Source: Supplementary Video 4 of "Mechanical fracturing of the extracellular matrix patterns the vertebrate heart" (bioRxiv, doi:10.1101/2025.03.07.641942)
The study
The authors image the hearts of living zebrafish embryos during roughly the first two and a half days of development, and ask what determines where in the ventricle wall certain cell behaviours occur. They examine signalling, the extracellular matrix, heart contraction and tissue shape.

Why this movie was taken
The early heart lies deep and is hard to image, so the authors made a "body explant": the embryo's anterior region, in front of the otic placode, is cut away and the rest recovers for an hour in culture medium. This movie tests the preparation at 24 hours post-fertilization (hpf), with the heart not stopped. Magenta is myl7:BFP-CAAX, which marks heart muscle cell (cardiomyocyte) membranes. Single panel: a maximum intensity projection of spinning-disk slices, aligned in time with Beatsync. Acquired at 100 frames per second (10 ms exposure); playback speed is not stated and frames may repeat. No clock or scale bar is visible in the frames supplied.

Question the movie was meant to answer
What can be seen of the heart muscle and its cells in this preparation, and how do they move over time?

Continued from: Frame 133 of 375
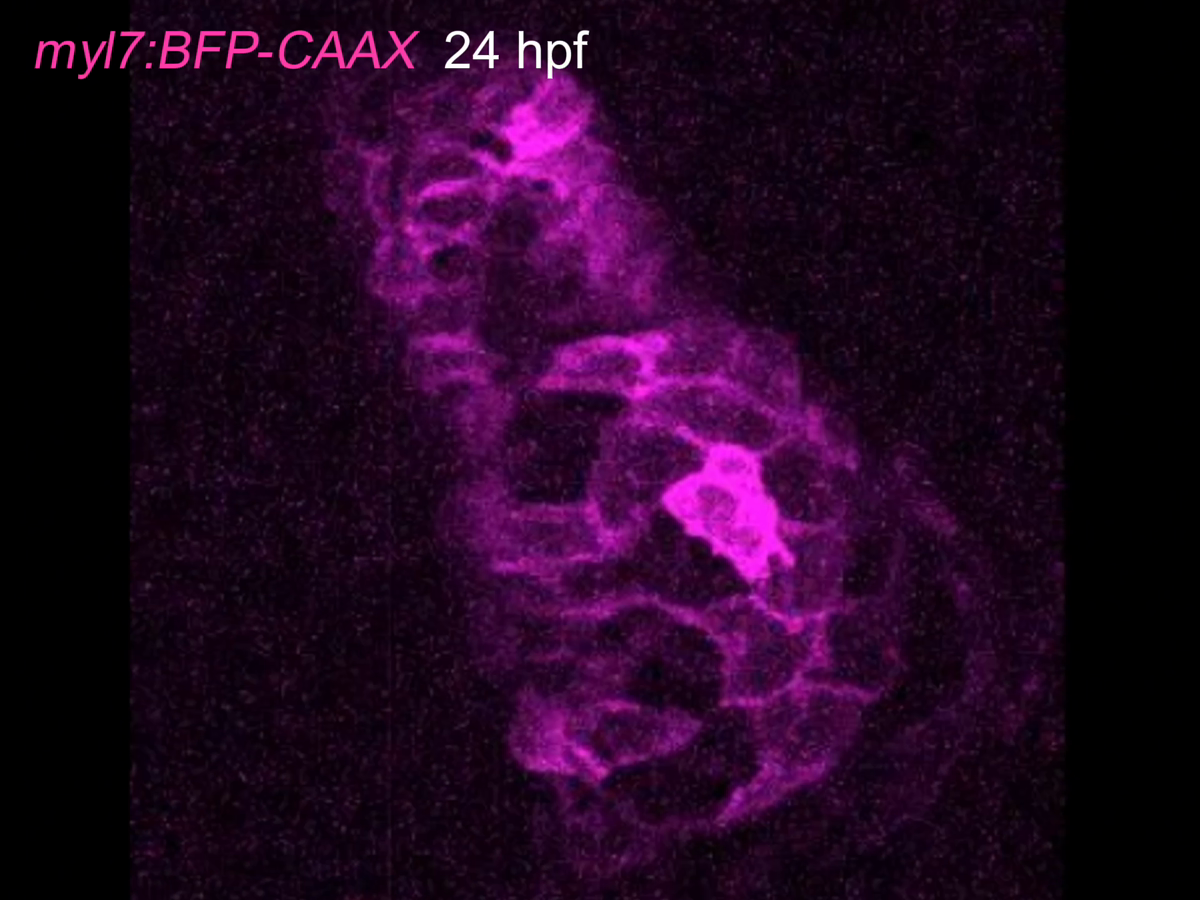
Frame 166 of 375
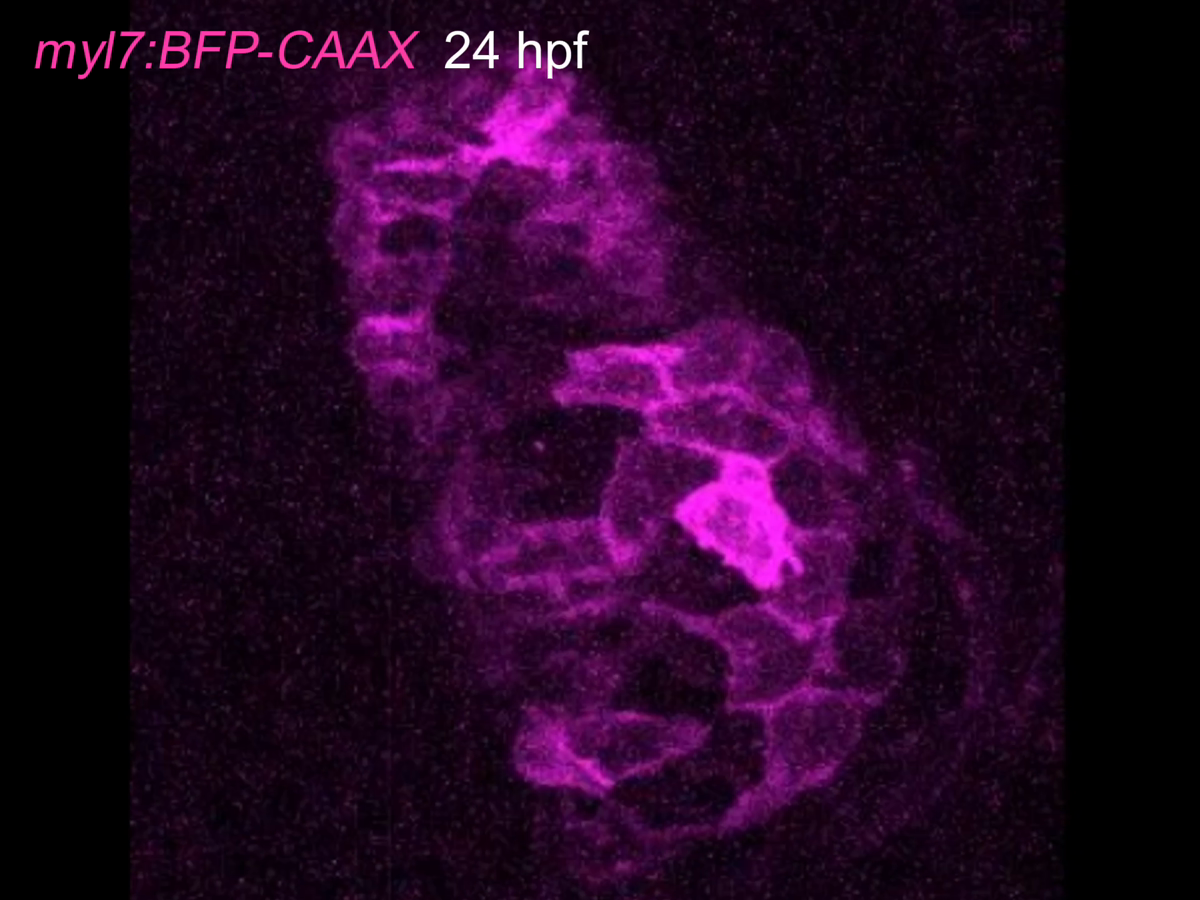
The wave ends in the narrow end, where the muscle finishes contracting and then relaxes, while the wide end is at rest. The dark-centred cell closes further until it is hard to make out, then reopens over the second half of the interval into a clear oval. This is the same closure as in the first showing of the beat. Relaxation again spreads from the middle: the wall there is already moving outward and the unlabelled interior widening while the dark-centred cell is still closing.

By the end, cardiomyocytes along the narrow end's wall lie in a row with nearly straight shared borders, probably because falling calcium has released myosin and recoil or refilling has stretched the wall. The order of these cells is unchanged within the cycle, so junctions appear to hold while the row deforms; a replay cannot show whether they survive repeated beats. The strongly labelled cell shifts only slightly toward the wide tip and its neighbours stay broad, which fits passive settling rather than a new contraction.

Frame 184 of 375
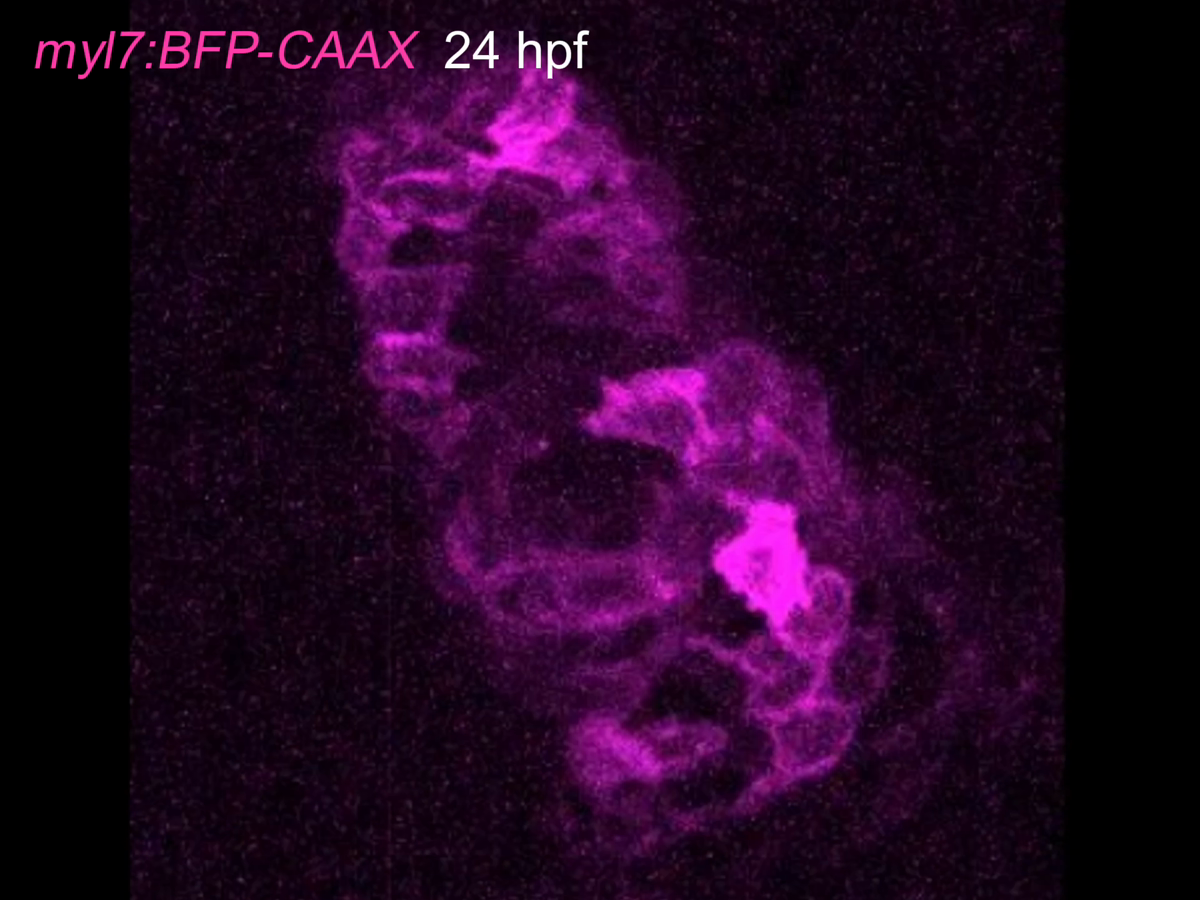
The replayed beat reaches wide-end contraction again, and a close look shows how the pull begins. After a nearly still pause, the cells beyond the strongly labelled cardiomyocyte begin to narrow while that cell is carried toward them, lengthening only slightly. Only then does it compact and slide further toward the tip, as those neighbours shrink to small, rounded outlines. This order suggests that muscle nearer the tip generates force first and tugs the next cell before its own myosin shortens it, although tilt and motion could contribute to the slight lengthening.

The strongly labelled cell's edge looks smoother while it moves fastest and jagged again at the turning point, when it is most compact and nearly still. Motion blur is therefore the simplest reason for the smoothing, so this change does not tell whether the spikes are slack, folded membrane or contacts under tension.

The middle is probably still passive: its interior rounds out, its bright cell is carried toward the wide end, and the spindle-shaped outline lengthens again. Narrow-end cells shift the same way while the dark-centred one stays open.

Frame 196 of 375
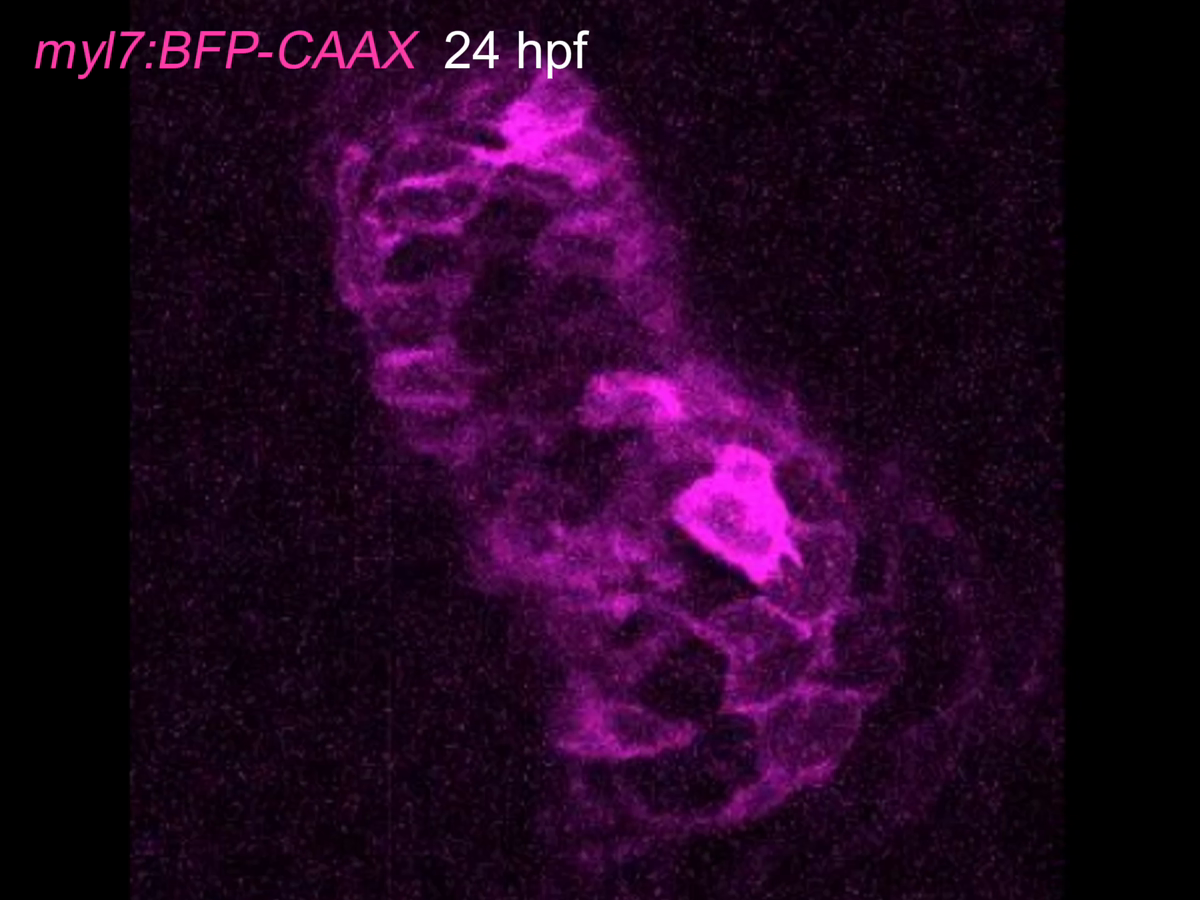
The wave passes from the wide end into the middle in this replay, and the handover overlaps: mid-tube muscle begins shortening while the wide end is only starting to relax. The spindle-shaped outline opposite the bright middle cell is the first to shorten, but it splits in view like two cells lying end to end, so this need not be one cell contracting early. That wall moves inward and blurs as the bright middle cell does most of its compacting, ending as a small arc, and the interior nearly closes. The two sides of the middle therefore constrict at about the same time, although the arc could partly be a cell turned edge-on.

Behind the wave, the small, rounded cells reopen into broad polygons, and the strongly labelled cardiomyocyte slides back and broadens, probably as myosin releases and the wall recoils. It moves quickly for most of this interval and part of its edge smooths, while the forked spike toward the reopening cells remains. Blur may hide the finer spikes, so tension at contacts and slack folding both remain possible.

Narrow-end cells shift slightly toward the middle and the dark-centred one opens a little, consistent with passive tugging or filling before their own contraction.

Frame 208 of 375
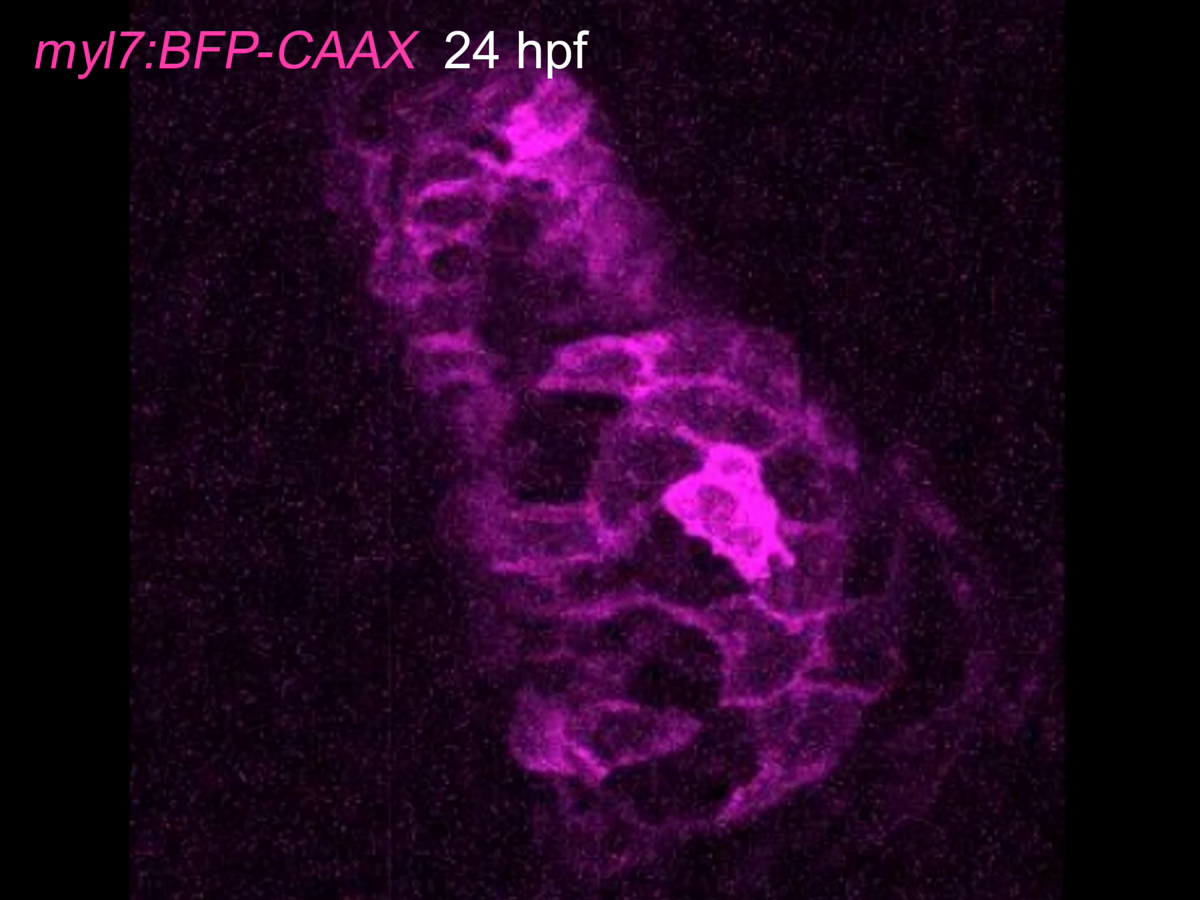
The wave enters the narrow end while the middle relaxes behind it, as in earlier showings of this beat. In the narrow end both walls draw inward, the unlabelled interior narrows, and the dark-centred cardiomyocyte closes from a broad oval to a small round gap, most strongly late in the interval. Myosin there is probably shortening, with tilt adding to the closure.

The middle's recovery begins earlier: a dark, cell-sized patch starts opening while the bright middle cell is still compact. That cell then lengthens and neighbouring borders sharpen, probably as calcium falls and the wall recoils. The patch ends up with straight edges, making a weakly labelled cardiomyocyte plausible, although interior remains possible. The wide end's nearby wall moves outward only to its resting outline, consistent with recoil.

The strongly labelled cell's thin extension returns before the bright cell broadens, then joins the opening borders, further favouring a contact stretched or turned into view. Each image is held for about three frames, so frame counts do not give the true beat rate.

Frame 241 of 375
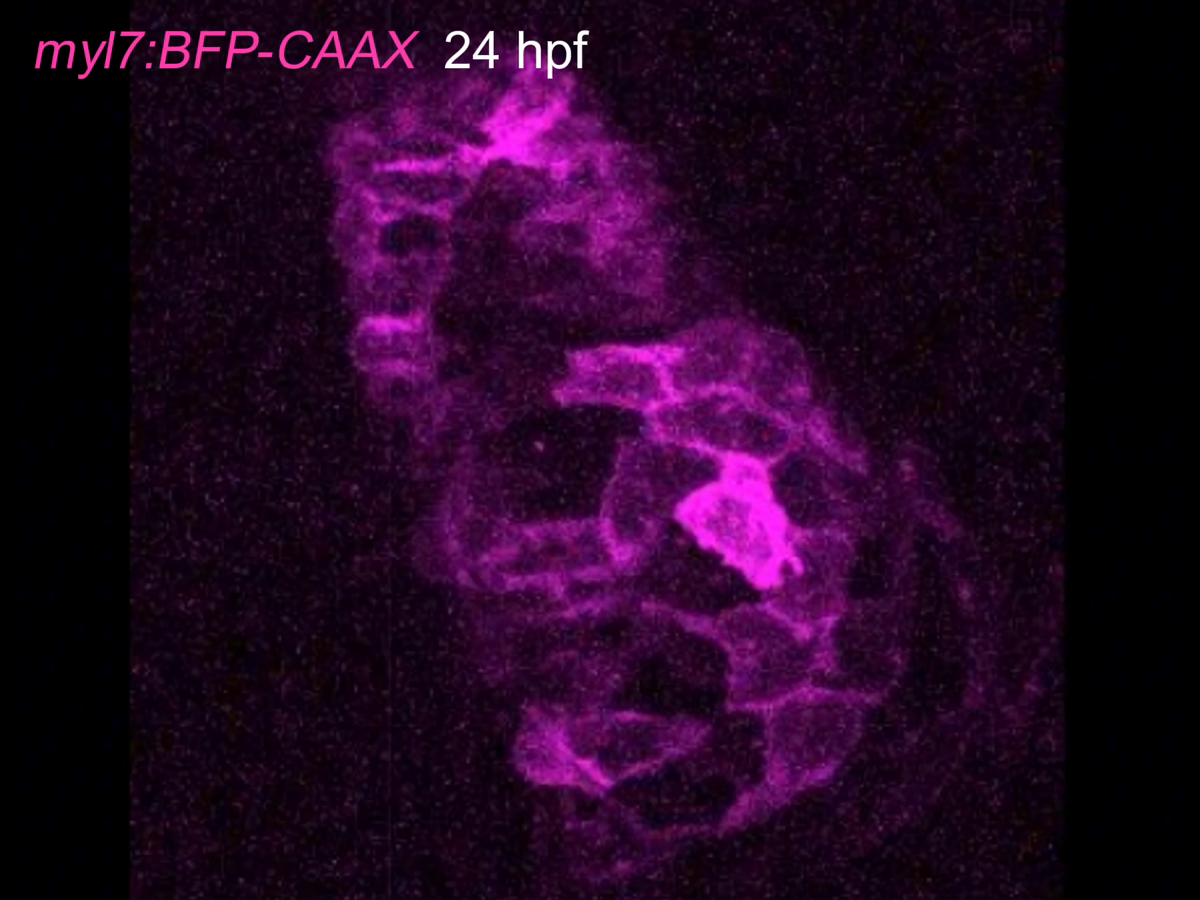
The replayed beat finishes in the narrow end and the muscle there relaxes, while the wide end stays at rest. The dark-centred cardiomyocyte first closes until it can barely be made out, then reopens into a clear oval. Well before it reopens, the same wall nearer the middle is already moving outward, so relaxation follows the wave toward the narrow tip, probably as calcium falls in each region in turn. By the end the wall's cells lie in their original row, with borders sharp and the interior beside them wide; recoil of wall and jelly, or refilling, could supply that stretch.

The middle's dark patch broadens as this wall retreats, loses its straight outer edge and runs into the interior. That makes interior likelier than the weakly labelled cardiomyocyte I suggested last time, though the projection cannot settle it.

The strongly labelled cell drifts only slightly toward the wide tip and its neighbours stay broad, which fits passive settling.

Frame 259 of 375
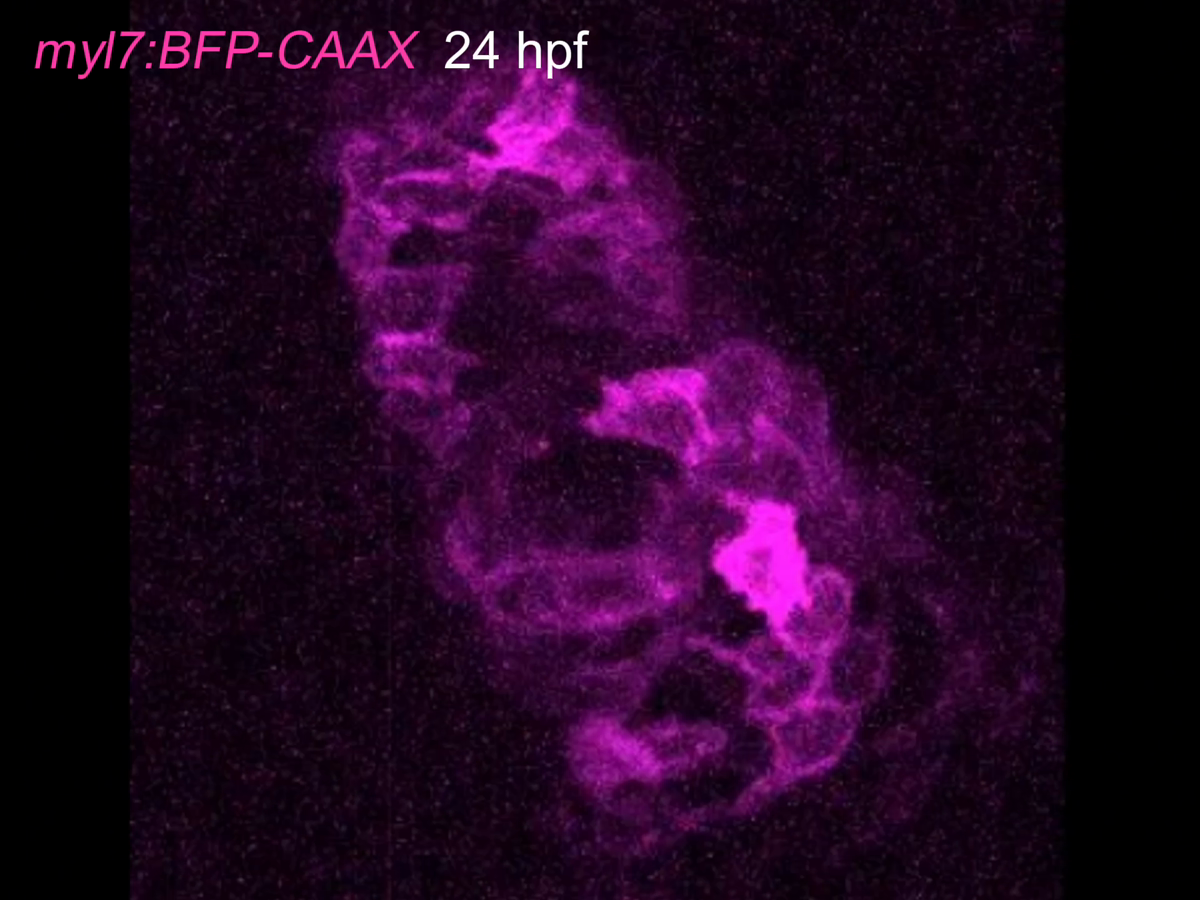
The wide end contracts again as the same beat is replayed, and both of its sides can be seen taking part. The muscle first stays almost still. Then the strongly labelled cardiomyocyte is drawn toward the tip, and only afterward compacts, while the cells beyond it shrink from broad polygons to small, crowded outlines. On the opposite wall a long, flattened cell shortens and moves inward, and the tip pulls up. Shortening on both sides suggests that myosin tightens the whole end, although tilt may add to it.

The strongly labelled cell's extension toward the middle shortens as its body compacts, more like membrane stretched between cells than a growing protrusion. Its edge smooths during the fast movement and becomes jagged when the cell is compact and nearly still, so blur can explain the change.

The middle is probably still passive: its interior rounds out and the spindle-shaped outline lengthens. Narrow-end cells are tugged the same way, with the dark-centred one still open.

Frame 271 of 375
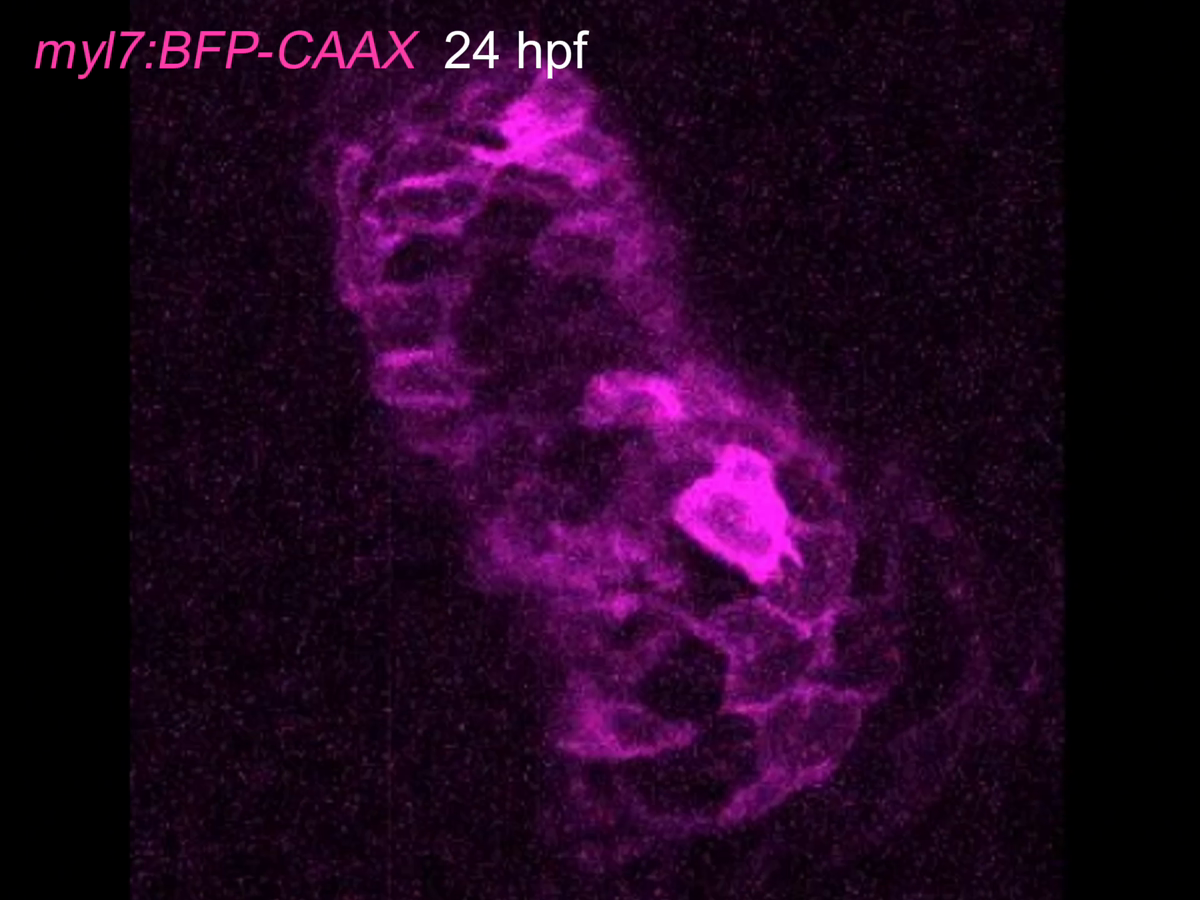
The wave passes from the wide end into the middle, and mid-tube muscle starts shortening while the wide end is only beginning to relax. The spindle-shaped outline shortens or splits first, probably because two cells in it come apart in view, and then blurs as that side moves inward. The bright cell opposite does most of its compacting during this inward movement, ending as a small arc, while the interior between them nearly closes. Constriction from both sides fits calcium-triggered myosin activation spreading through coupled cells, although folding or tilt could exaggerate the closure.

Behind the wave, crowded cells reopen into broad polygons. The strongly labelled cardiomyocyte slides back and broadens, its centre becoming dimmer than its rim, as expected if a relaxing cell flattens and less overlapping membrane is projected. Its forked spike toward the reopening cells stays visible while finer spikes blur, which does not separate tension at contacts from slack membrane.

Narrow-end cells shift slightly toward the middle with the dark-centred one open, probably still passive. Cell shapes match the previous cycle at this phase because the same images are being replayed.

